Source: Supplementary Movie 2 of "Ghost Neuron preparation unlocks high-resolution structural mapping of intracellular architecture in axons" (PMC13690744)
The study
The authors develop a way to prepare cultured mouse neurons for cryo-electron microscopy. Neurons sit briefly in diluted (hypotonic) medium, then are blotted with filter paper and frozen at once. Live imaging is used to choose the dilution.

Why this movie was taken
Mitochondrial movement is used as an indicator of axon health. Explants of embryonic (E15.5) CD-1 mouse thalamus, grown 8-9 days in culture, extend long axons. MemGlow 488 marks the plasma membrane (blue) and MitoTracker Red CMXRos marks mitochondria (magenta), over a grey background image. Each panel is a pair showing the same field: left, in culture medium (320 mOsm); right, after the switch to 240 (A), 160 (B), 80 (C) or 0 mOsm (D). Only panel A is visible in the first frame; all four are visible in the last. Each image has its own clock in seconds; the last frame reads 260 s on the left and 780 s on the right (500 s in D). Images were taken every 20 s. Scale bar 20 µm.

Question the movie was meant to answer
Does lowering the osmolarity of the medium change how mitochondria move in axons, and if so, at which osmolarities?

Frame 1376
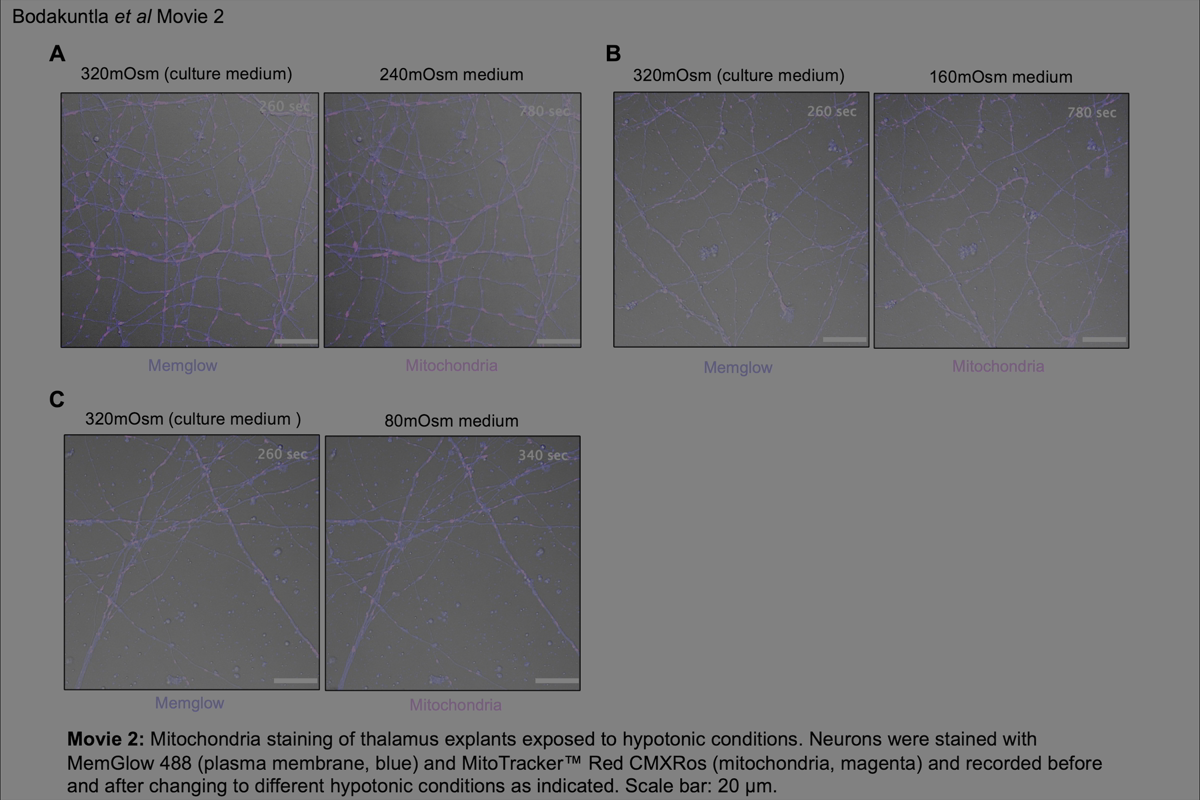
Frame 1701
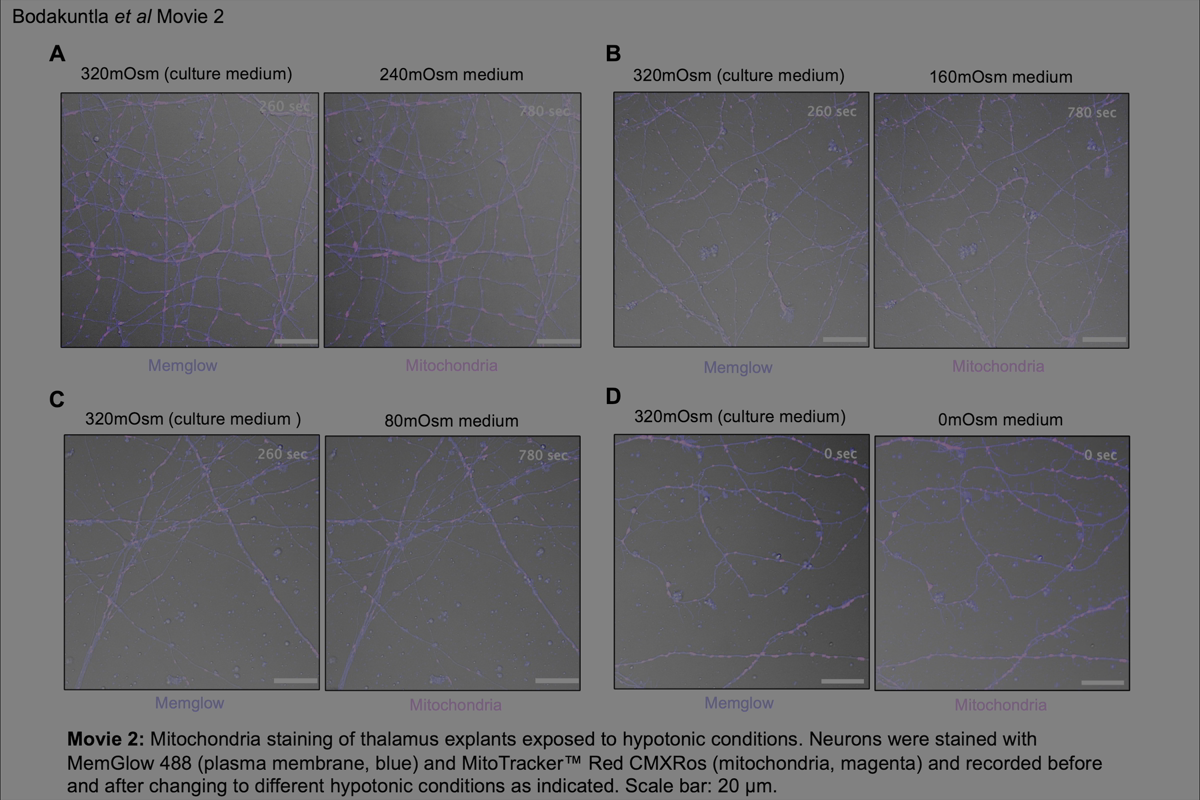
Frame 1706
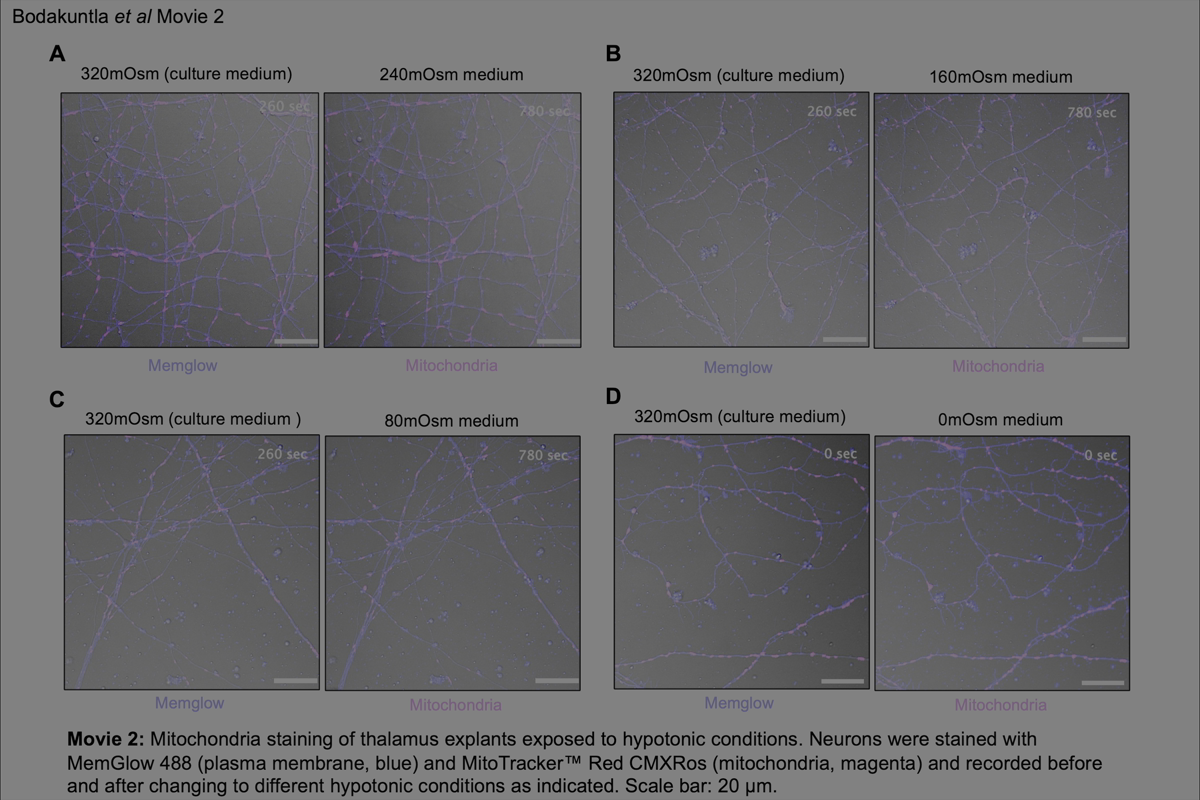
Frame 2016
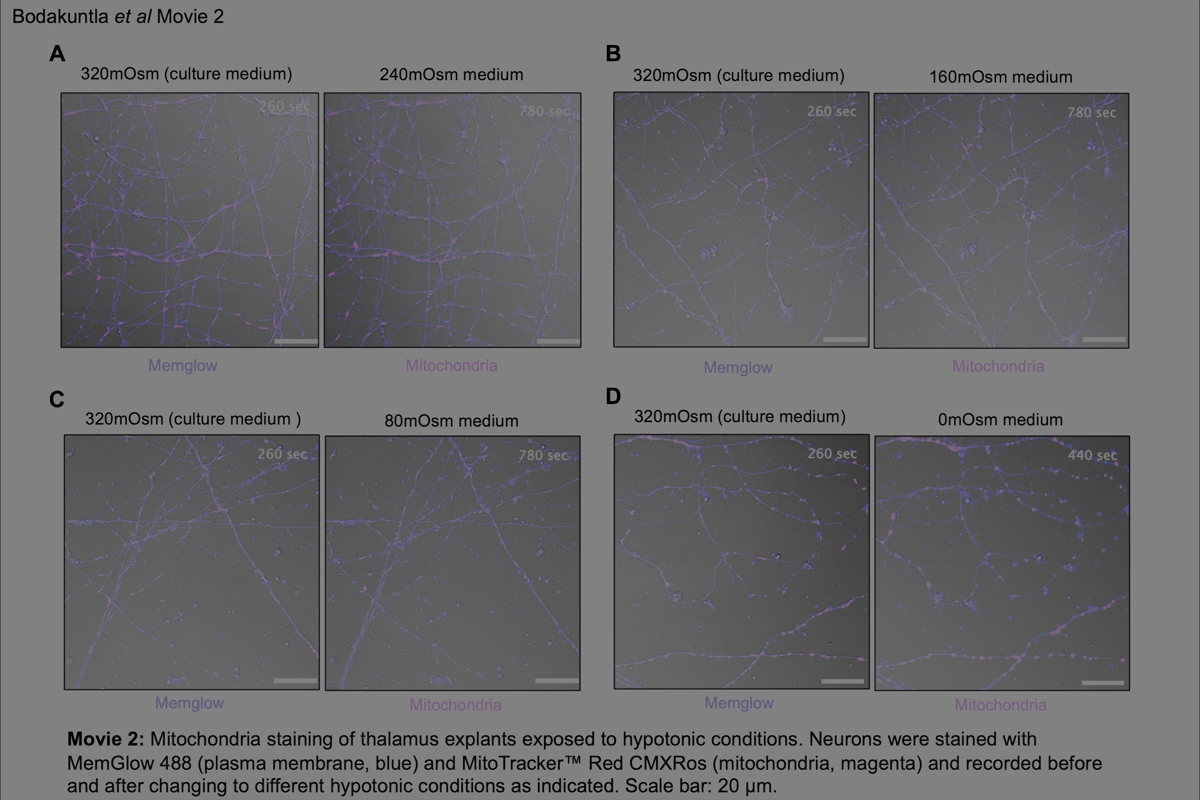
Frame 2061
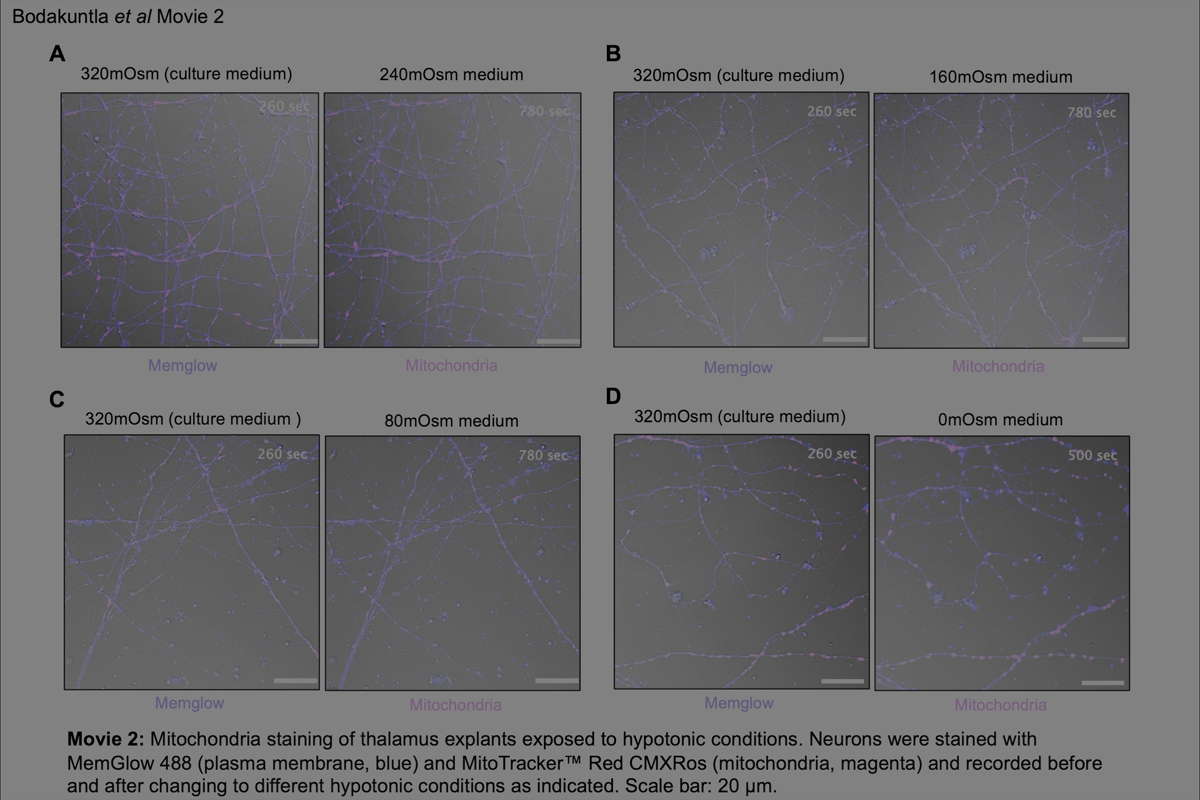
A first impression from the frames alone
Mitochondrial transport stops before axon beading becomes obvious. Seen: on the crossing axon a small mitochondrion passes a docked neighbour, covers about 13 µm in the first two minutes, then stops and only jitters. No comparable run follows after about 140 s. MemGlow swellings only begin to stand out at about 100-120 s and are obvious from about 220 s, and the crossing axon was still continuous when the mitochondrion halted. Known: transport needs ATP, intact tracks and low calcium. Inference: the arrest is biochemical or track-based (diluted ATP, store calcium acting through Miro, microtubule loss) and not simply a pinched shaft, so stalled motility may be an earlier sign of osmotic failure than shape. Caution: few mitochondria were moving, frames are 20 s apart, and sub-resolution constrictions could precede visible beads.

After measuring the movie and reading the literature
Mitochondrial runs fade as axons become beaded
In one field of mouse axons put into solute-free medium, long mitochondrial runs die out over about three and a half minutes while many axons are already becoming uneven, and the movie cannot show which fails first.

The decisive test is whether, on the same axon, mitochondria stop before the membrane becomes uneven. It could be read on two of nine axons and came out one each way. The claim that transport fails first is therefore neither shown nor excluded.

I rebuilt the 40 images of the 0 mOsm field, corrected drift and made kymographs in both media. The named mitochondrion passes a docked neighbour and travels roughly 13-16 µm, mostly in two minutes. It does not then stop: it shuttles over 4.5 µm until 680 s, while two docked neighbours stay within 0.6 µm, and finally joins another mitochondrion. Such bounded movement is not special to solute-free medium, since it is common in culture medium in other fields.

'No comparable run after 140 s' is wrong. Two runs follow, both on the lower-left axon: 9-10 µm at 140-180 s and about 7 µm at 180-220 s. Afterwards long runs are essentially gone. Tracks over 3 µm per 100 s fall from 6 of 92 to none or one, against 2 of 88 and 4 of 85 in culture medium. A second tracker reported eight later runs; seven are false links and the last, at the image edge, is unclear.

Unevenness of the membrane signal across the field is up 17% at 80 s, 35% at 140 s and 82% at 240 s. Fitted onset is 60 s or earlier in six of nine axons. On the crossing axon it was up 25% when the mitochondrion halted. On the lower-left axon it was flat until after both runs had ended, which favours the first reader. The culture-medium movie also drifts up 18% by 260 s, so the earliest onset times are soft, although simulated dimming adds only 2%.

What is seen is an overlap in time, in one field. Mechanism is untested: there is no ATP, calcium or microtubule signal, and opaque magenta hides the membrane beside mitochondria.

The source paper reports the loss of motility at 0 mOsm and plots it for four experiments. Its Fig. 3 kymographs could not be opened, so timing may be visible there. The closest result on order is peroxide stopping transport hours before beading (PMC3407799). What is left as new is slight. Images every 1-2 s with separate channels, scored axon by axon, would settle it.

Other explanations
1. Transport fails before shape (the first reader's view), about 20%: for - 1 of 2 readable axons (lower left), and a published precedent with peroxide; against - 1 of 2 (crossing axon), and runs at 140-220 s while the field was already beading. No biochemical readout.
2. Constriction blocks transport, about 10%: for - unevenness comes first field-wide and on the crossing axon; against - flat index on the lower-left axon when its runs end, and the shuttling mitochondrion leaves its stretch at 700 s. Local constrictions could not be judged.
3. Chance from few movers, about 10% for the field-wide fading, about 60% for the single halt: only 2/88 and 4/85 tracks exceed 3 µm per 100 s in culture medium. The paper's four experiments show the loss itself is real.
4. Artefact of dimming or focus: MemGlow falls to 50%; simulated dimming shifts the index about 2%. The culture-medium movie also rises, by about 18% at 260 s with a fade to 75%, so part of the early rise (27% at 120 s) could be the same imaging drift; grey sharpness falls 2.38 to 2.06, mostly in the first 240 s. This weakens the early onset times, not the later beading.
5. Unknown delay between medium exchange and '0 sec' affects absolute times only.

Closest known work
Nearest opened on the effect: PMC13690744 (source): same movie, loss of mitochondrial motility at 0 mOsm; no timing against beading in what I could read.
Nearest opened on the order: PMC3407799: hydrogen peroxide stops axonal mitochondrial transport hours before beading; azide also inhibits transport. Same proposed order, different insult, hours rather than minutes.
PMC7260201 (opened): TRPV4 activation impairs axonal mitochondrial transport, Miro modulates toxicity; not osmotic in the passages read.
PMC7886671 (opened review): mechanical stress, TRPV4 calcium, microtubule loss, impaired transport, then varicosities; not osmotic.
PMC11706780 (opened): hypotonic medium enlarges axonal nanopearls; shape only.
Search-result openings only: PMC4282704, PMC13131547.
Left as new: only a rough overlap in time of two known effects in one field, with the order unresolved.

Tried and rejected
Shuttling as a 0 mOsm-specific state: rejected by culture-medium controls. The one-dimensional version of that test found 3 shuttlers of about 90 long tracks at 260-520 s and none in this field's control, too few to use.
Automatic run counts from kymographs: rejected for false links.
Two-dimensional tracking shows no motility drop in panel C at 80 mOsm (10-21 of about 115 before and after), against the paper's reported drop; it counts all detections and loses fast runs, so I do not use it to challenge Fig. 3.
B-G beading index: contaminated by magenta; replaced by B-R, which is darkened under mitochondria. The B-G index gives earlier onsets for some axons (upper 30 rather than 100 s; lower left 80 rather than 100 s).
Local minimum-width profiles: uninformative. Top bundle and swaying upper-right axon left out.

